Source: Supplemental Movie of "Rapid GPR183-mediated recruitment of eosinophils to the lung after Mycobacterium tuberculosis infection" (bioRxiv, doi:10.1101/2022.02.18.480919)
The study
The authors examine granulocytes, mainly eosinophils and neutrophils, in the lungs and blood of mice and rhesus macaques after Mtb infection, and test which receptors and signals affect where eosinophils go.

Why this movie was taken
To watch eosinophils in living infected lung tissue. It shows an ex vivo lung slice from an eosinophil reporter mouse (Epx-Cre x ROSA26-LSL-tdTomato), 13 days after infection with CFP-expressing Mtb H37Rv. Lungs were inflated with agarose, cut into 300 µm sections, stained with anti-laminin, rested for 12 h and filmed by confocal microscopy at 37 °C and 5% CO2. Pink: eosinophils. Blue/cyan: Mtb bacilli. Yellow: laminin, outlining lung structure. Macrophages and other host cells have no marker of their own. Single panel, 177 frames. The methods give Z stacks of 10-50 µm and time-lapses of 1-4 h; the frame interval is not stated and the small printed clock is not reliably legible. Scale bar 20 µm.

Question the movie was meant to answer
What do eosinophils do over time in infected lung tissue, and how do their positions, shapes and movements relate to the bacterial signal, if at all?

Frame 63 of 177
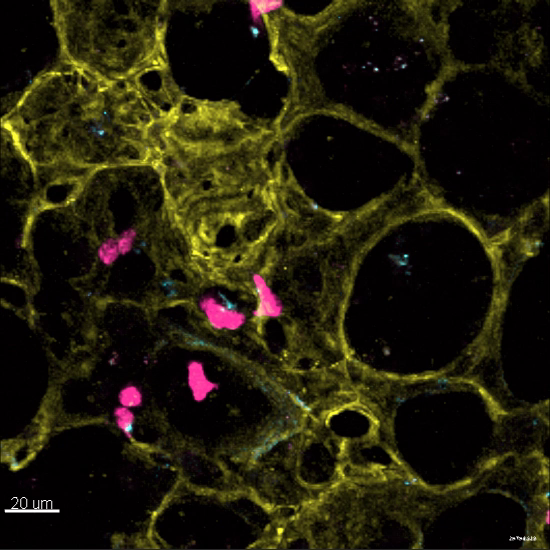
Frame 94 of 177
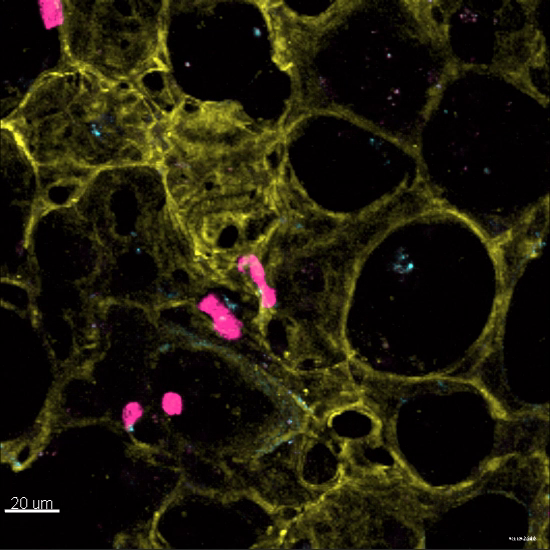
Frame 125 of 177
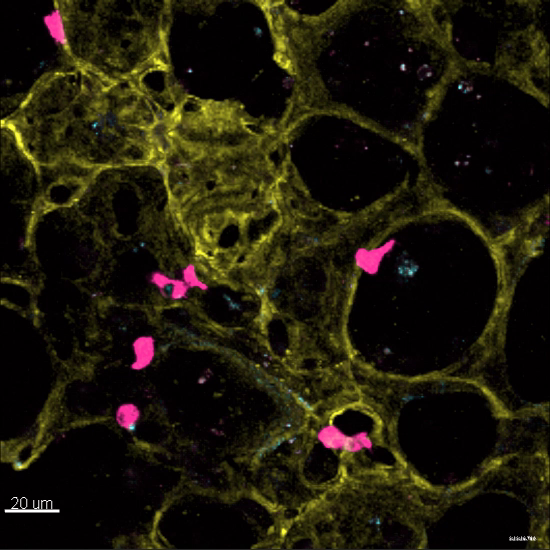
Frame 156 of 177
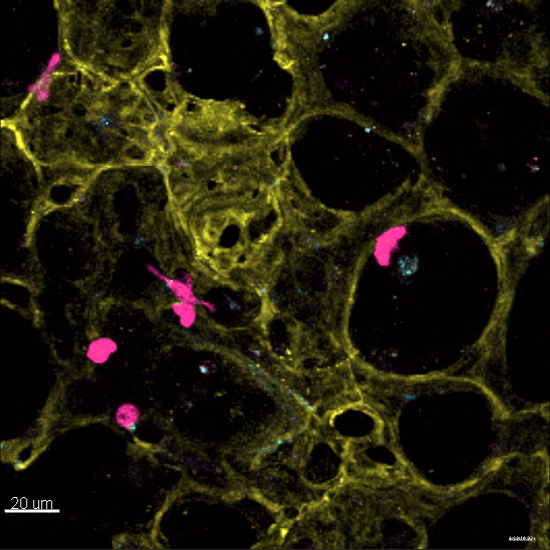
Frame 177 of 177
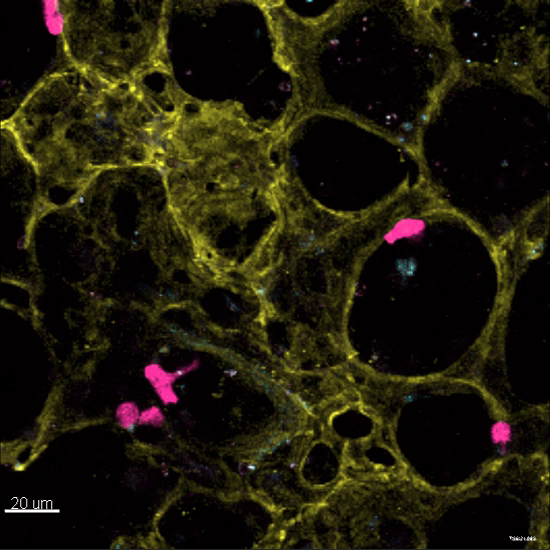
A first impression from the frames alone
Eosinophil at a persistent Mtb contact changes from mobile and elongated to round, pitted and arrested. Frames: the cell at this Mtb signal is lobed or on a stalk through about frame 81, then round and pitted from about 96-101, fixed to about 1 µm, with dimmer, more textured tdTomato late (161-177), while other eosinophils keep crawling. This argues against general slice failure. Pits could be vacuoles, granules or nuclear lobes excluding reporter. Inference: local arrest by adhesion, activation, uptake load or early death. Two cells overlapped at frames 49-57, so the arrested cell may not be the original contact.

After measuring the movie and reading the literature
Eosinophil on TB bacteria rounds up and dims
In a living infected lung slice, one eosinophil tethered to a clump of tuberculosis bacteria stopped putting out protrusions, became a sphere and dimmed while others stayed bright, but other eosinophils touching bacterial signal did not do this, so neither death nor a bacterial cause is shown.

The late state is real, in one cell of one movie. It was not shown to be death, and nothing shows that the bacteria caused it: other eosinophils touching CFP-channel signal were dim in only 3 of 120 detections and round in 1 of 120.

From the first frames a small pear-shaped eosinophil sits on a bright bacterial clump at the lower-left septum, tethered by a tail. It moves only about 0.8 µm, so it was not the mobile cell that the first reader described. The mobile lobe below it looks like a second eosinophil that crosses at 49-58 and leaves. Which cell stayed is likely but not settled, because the crossing cell covers the tail in several frames.

The contact cell puts out its last protrusions at 68-70. From about 71 it draws in its tail, and by the end its outline has reached 55 µm², the size of an ordinary free round eosinophil. That is retraction, not abnormal swelling. From about 112 it drops below the display ceiling and keeps dimming.

The movie scans through focus every 4.4 frames, but the dimming and texture appear at all six focal phases. Among round cells in frames 121-173, this one is dim in 34 of 47 views and the others in 0 of 24. When cells of any shape are counted, 9 of 146 non-touching late detections are also dim.

Two limits weaken the reading. The display clips bright cells, hiding their texture and any bleaching, so the 'pits' may partly be normal texture unmasked. And my test for a frozen interior failed its control: pattern persistence was as high in frames 1-48, when the cell still had its tail. I therefore drop that claim.

I favour a declining, perhaps dying cell (40%) over a live arrested one (30%) or bleaching with unmasked texture (25%). No lysis or fragment is seen. The fading bacterial signal is not evidence of killing, since most other spots and a fibre fade too.

The paper reports eosinophils slowing beside infected cells and appears to show this cell, still bright, in Fig 2E. Its later fate is not described in what I read. The nearest opened work shows macrophages dying at Mtb clumps, with a death dye. What is left as new is a single suggestive eosinophil, worth a repeat with a death dye and unclipped imaging.

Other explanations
1. Live, stable arrest (adhesion, activation, degranulation), about 30%. For: sharp outline, normal final size, no lysis, interior freeze not shown. Against: progressive dimming.
2. Photobleaching of a stationary, initially less bright cell, with normal texture unmasked below the clipped display, about 25%. For: clipping hides headroom; CFP-channel signals fade widely. Against: 0/50 neighbour detections below red 230 in frames 120-169, and a long-resident top-left cell at 253-254 in frames 91-177, though clipping may hide their bleaching. Does not explain rounding.
3. Focus or z movement of this cell, about 5%. Against: all six phases dim, stable area, small laminin shift.
4. Cell swap at 49-58, about 30%, compatible with all above: it breaks the before/after history, not the change from 59 on.
5. Bacterial killing from fading CFP: rejected. Contact falls to 0.26 of its start; right wall 0.24, upper left 0.08, junction 0.10, lower-left tip 0.35, capillary 0.52 and fibre 0.39 also fall; the alveolar cluster rises 3.3x.

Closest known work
Nearest: PMC5319838 (opened): time-lapse of human macrophages taking up Mtb clumps, death scored by loss of internal movement and DRAQ7 entry. Same: a phagocyte changing at a bacterial clump. Differs: macrophages in culture, uptake shown, death dye used. Left as new: only a single eosinophil in lung tissue that rounds and dims at an Mtb contact, with death unproven.
PMC3280314 (opened): S. aureus supernatant and alpha-hemolysin kill eosinophils within 15 min to 2 h; flow cytometry, soluble toxin.
PMC12022494 (opened): electron microscopy of eosinophil cytolysis and ETosis in gastric cancer; fixed, no infection.
PMC6868031 (opened): review; eosinophils phagocytose live mycobacteria in mice; no single-cell fate in the passages read.
PMC5934482 (abstract only): viable vs necrotic neutrophils and Mtb growth.
Nine searches found no live record of eosinophil decline at an Mtb contact; only open PMC titles and abstracts are covered.

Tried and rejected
Frozen interior as a sign of death: dropped, the same measure is as high in frames 1-48 and unmeasurable in clipped cells.
Swelling: rejected, normal final size.
CFP loss as killing: rejected.
Roundness alone as abnormal: rejected, free round eosinophils (circularity 0.96-0.98) stay bright and moving.
'Mobile to arrested': rejected for the contact body.
Contact in general causes the change: not supported.
First segmentation lost the cell; redone in a check. First CFP boxes missed the alveolar cluster; relocated in a check. Clock not securely read, so times are frames.

